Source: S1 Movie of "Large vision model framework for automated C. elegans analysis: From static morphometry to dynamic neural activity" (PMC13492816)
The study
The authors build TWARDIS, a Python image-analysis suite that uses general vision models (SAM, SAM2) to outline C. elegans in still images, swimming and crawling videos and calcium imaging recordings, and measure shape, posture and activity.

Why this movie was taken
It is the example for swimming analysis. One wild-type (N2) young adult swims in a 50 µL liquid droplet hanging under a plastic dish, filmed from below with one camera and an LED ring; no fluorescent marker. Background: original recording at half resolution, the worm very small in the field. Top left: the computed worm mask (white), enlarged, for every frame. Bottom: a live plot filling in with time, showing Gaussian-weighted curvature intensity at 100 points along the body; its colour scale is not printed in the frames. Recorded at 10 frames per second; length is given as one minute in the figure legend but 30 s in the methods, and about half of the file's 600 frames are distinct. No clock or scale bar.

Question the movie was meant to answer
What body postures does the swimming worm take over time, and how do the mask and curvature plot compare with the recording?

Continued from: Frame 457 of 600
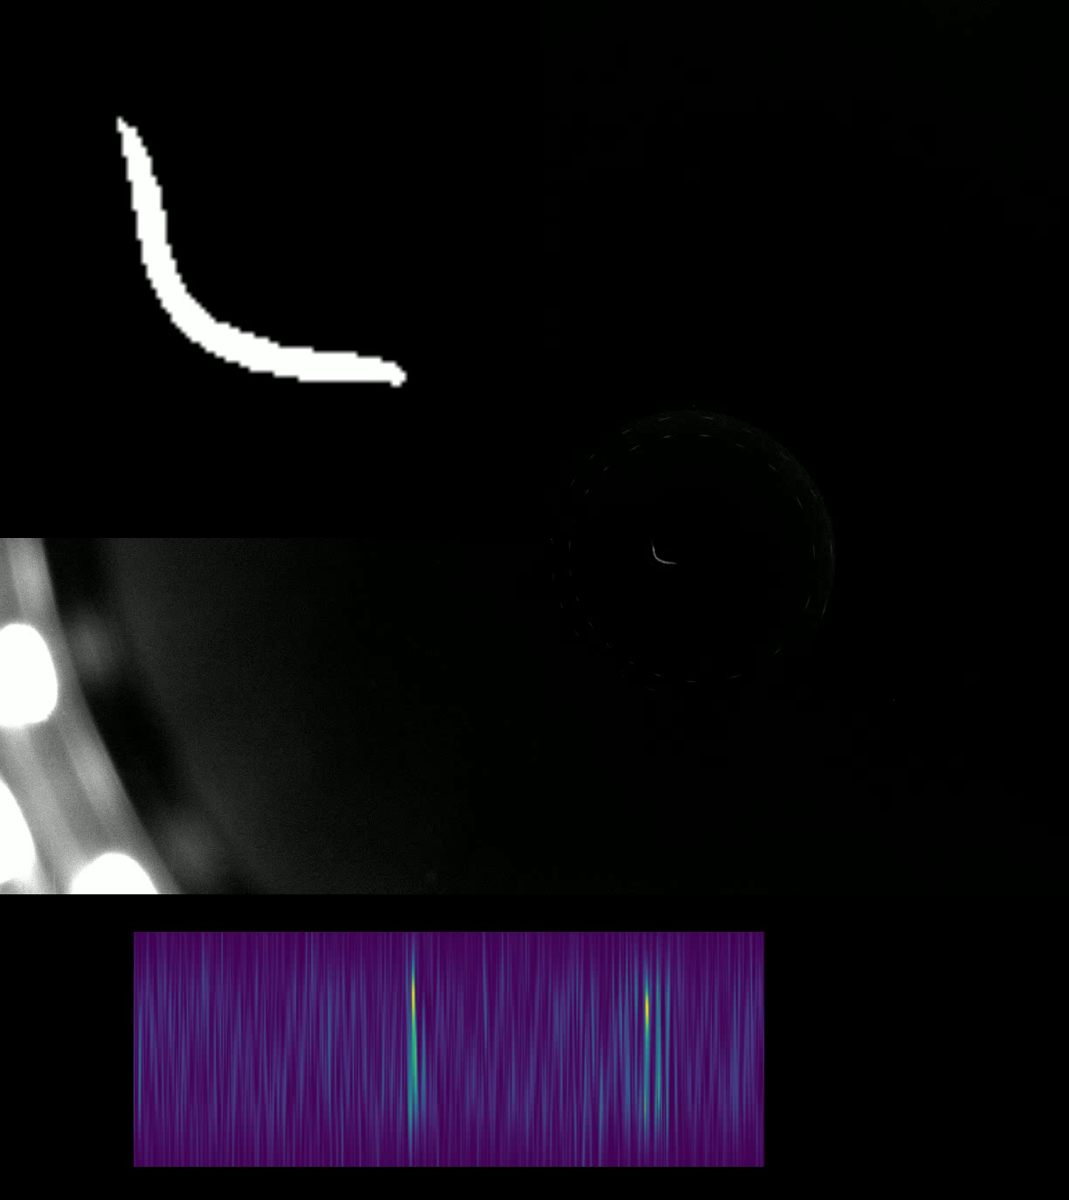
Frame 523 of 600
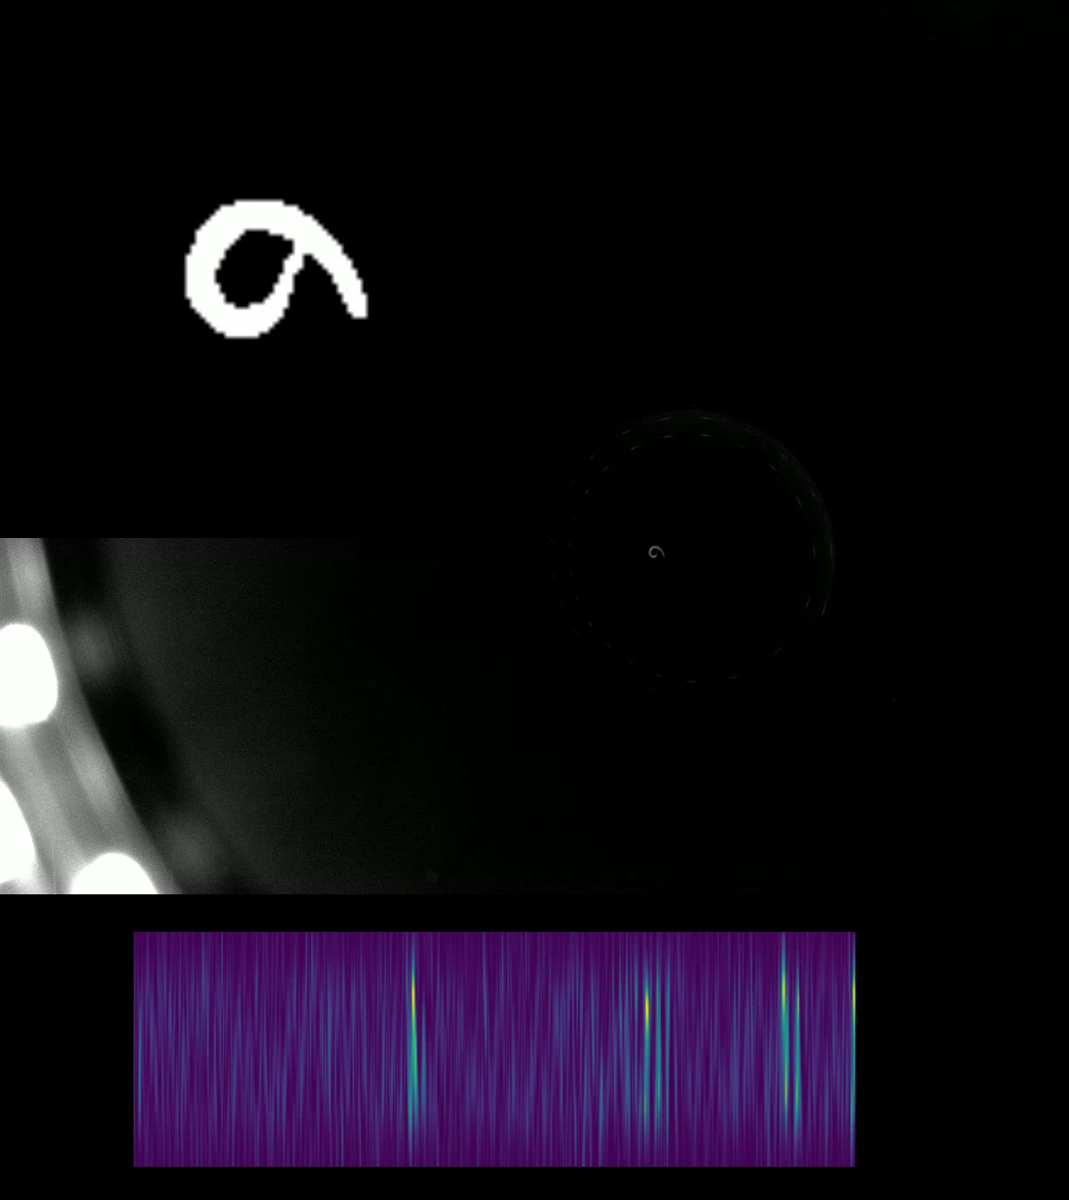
The motor circuit is breaking into deep bends more often: the worm has begun two more bouts, each sooner after the last than the one before (about 10 and 5 s, against 17 s earlier). The curvature plot first adds two strong bands about 1.0 s apart, more than two ordinary swim cycles. At each peak the body closes into a loop with the head tip against its own rear flank. Between them it opens and bends briefly the other way. Alternating strokes then return at about 2.2 Hz, before the head curls into a loop again, matching a new strong band.

All these loops bend toward the same body side as the earlier coils. That would fit a repeated one-sided turning command (ventral in crawling worms), though chance clustering could also shorten the gaps and a worm that rolled would confuse the sides.

The first of these bouts turns the axis by only about 40 degrees. The worm hardly travels, even while beating, after covering nearly two body lengths before. A steady current would probably have kept carrying it, so the earlier progress was more likely self-propelled. Bends still run from head to tail throughout, so reversals do not explain the poor progress.

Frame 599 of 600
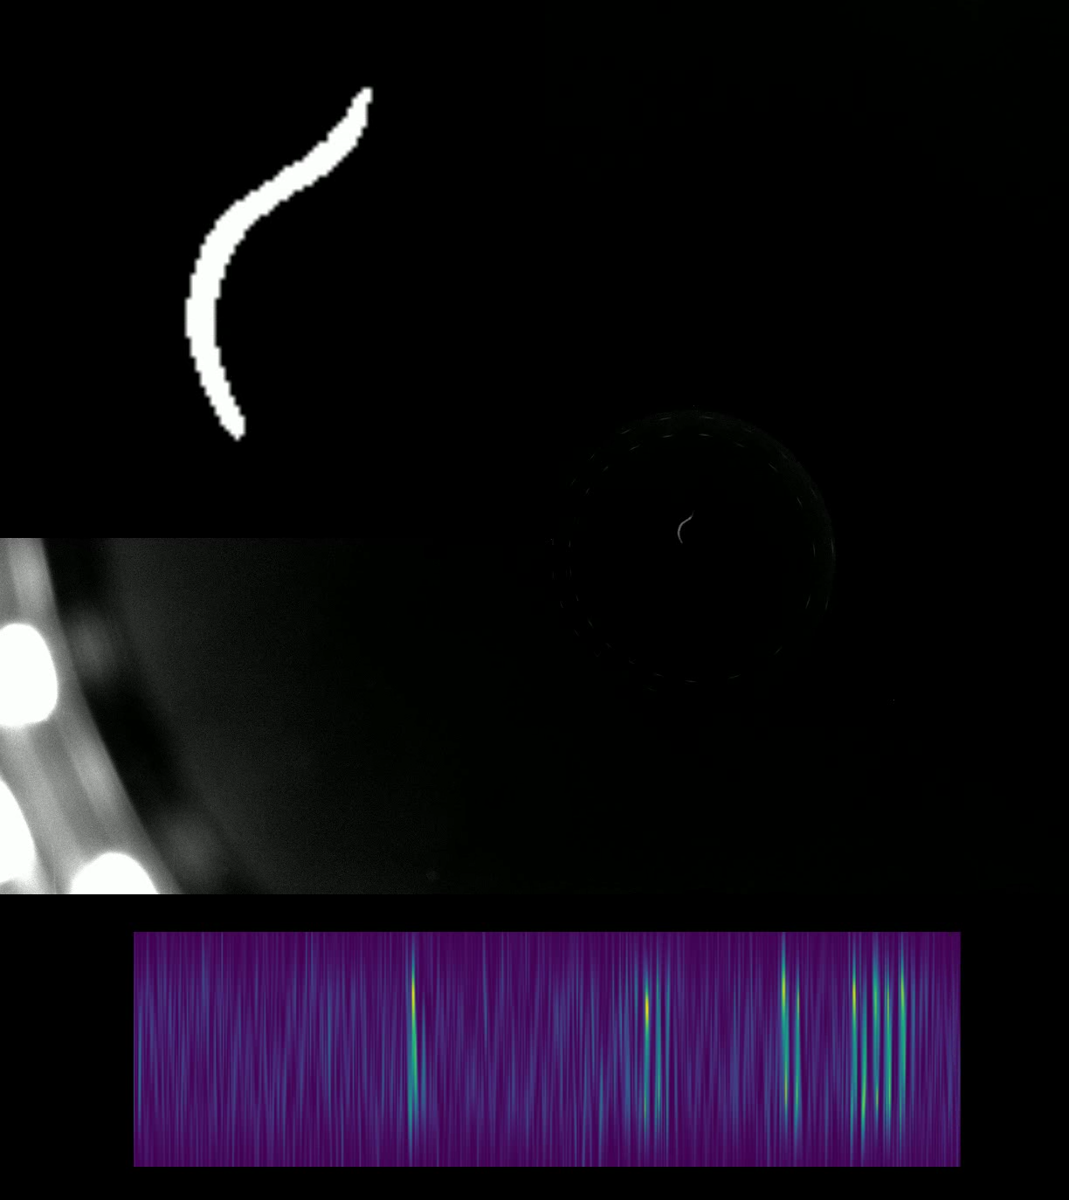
The motor circuit produced its longest deep-bend bout: five strong curvature bands, counting the loop already reported, spaced 0.7 to 1.1 s apart, about two ordinary swim cycles. At each peak the head curls round to the rear flank, always toward the same side; between peaks the body opens to a near-straight or S posture with a weak bend the other way. Repeated one-sided drive on a slowed but continuing beat is therefore more likely than one held coil. A last, weaker bend to the same side ends the bout.

Alternating S and C postures then return with only weak stripes. This prompt recovery to about 2.3 Hz, with renewed travel, argues against muscle fatigue. The head-to-tail axis swings through roughly 245 degrees, the largest turn in the movie. The worm moves about 0.8 of a body length while turning, then another 0.8 along a clearly different course, head end first. With the second bout, this is the best evidence here that deep bends reorient swimming.

Mask and plot agree on bout timing. The plot's peaks fall at differing body positions partly because it does not keep head and tail at fixed ends from frame to frame. The ventral side remains unresolved.

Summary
The worm swims by alternately shortening dorsal and ventral body-wall muscle against its pressurised cuticle, at about 2.0–2.4 Hz. Bends run from the end that leads, probably the head, to the other end throughout, with a lag of about 0.6 cycle, so one wave is roughly one and a half body lengths. Times assume 10 frames per second: all 600 frames differ, giving 60 s, and half that duration would imply an implausible beat near 5 Hz.

From 0 to about 20 s the worm passes through C, J and S postures without a visible pause, making little headway. Four episodes of deep bending then interrupt the beat:
- At about 20 s, a single dominant coil and a weaker bend; the body axis turns about 50 degrees.
- At about 36–39 s, two moderate bends, then three strong, successively weaker ones; the axis turns about 180 degrees.
- At about 47–48 s, two loops; about 40 degrees.
- At about 52–56 s, five loops or tight coils and a weaker bend; about 245 degrees.

All deep bends are toward the same body side, unless the worm rolled. Shallow swimming resumes each time, and the movie ends in an S. The clearest propulsion, about 0.2 body lengths per second head first, follows the second and last bouts; earlier travel was largely sideways drift. A turning drive superimposed on the swim rhythm would probably explain the bouts, but no neurons were recorded.

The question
The movie answers it largely. The worm mainly takes broad C, U and J shapes (frames 1, 153, 305, 457) and shallow S shapes (77, 599), with occasional coils and loops (204, 372, 381, 473, 523). The mask matches the worm in the droplet in every open posture and in all the closed loops. The curvature plot follows the amount of bending closely: narrow moderate stripes accompany ordinary beating, and strong bands accompany deep bends. It does not show bend side, and it does not keep head and tail at fixed ends between frames, so stripe slope and peak position should not be read as wave direction. About four samples per cycle resolve wave direction when the mask is followed frame by frame. The ventral side stays unresolved, and the head is inferred from wave direction and travel rather than anatomy.

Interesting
1. Deep-bend bouts come closer together. Their first strong bends are separated by roughly 17, 10 and 5 s. This could be rising turning drive, a behavioural state change or chance; confidence in a real trend is low with four bouts. Longer recordings of many worms, compared with randomised bout times, would test it.

2. Each deep bend is one slow, lopsided beat. Within bouts, strong bends recur every 0.6–1.1 s, about twice the ordinary cycle of 0.43 s, with a weak opposite bend in between and no reversal of the wave. This resembles the curvature pulse added to a continuing body wave described for crawling turns (PMC5030097). The spacing is secure and the constant side fairly secure. Higher-magnification filming with signed curvature and a ventral marker, plus calcium imaging or silencing of SMD and RIV, would test the mechanism.

3. Deep bends steer the swimmer. Every bout turns the body axis toward the side of the bend, and the two bouts with most deep bends give the largest turns. After those two the worm swims off along its new heading. Confidence is good that bouts reorient the body, and moderate that they set the course, since flow in the droplet also moves the worm. Tracking headings across many bouts with tracer beads in the droplet would separate steering from flow.

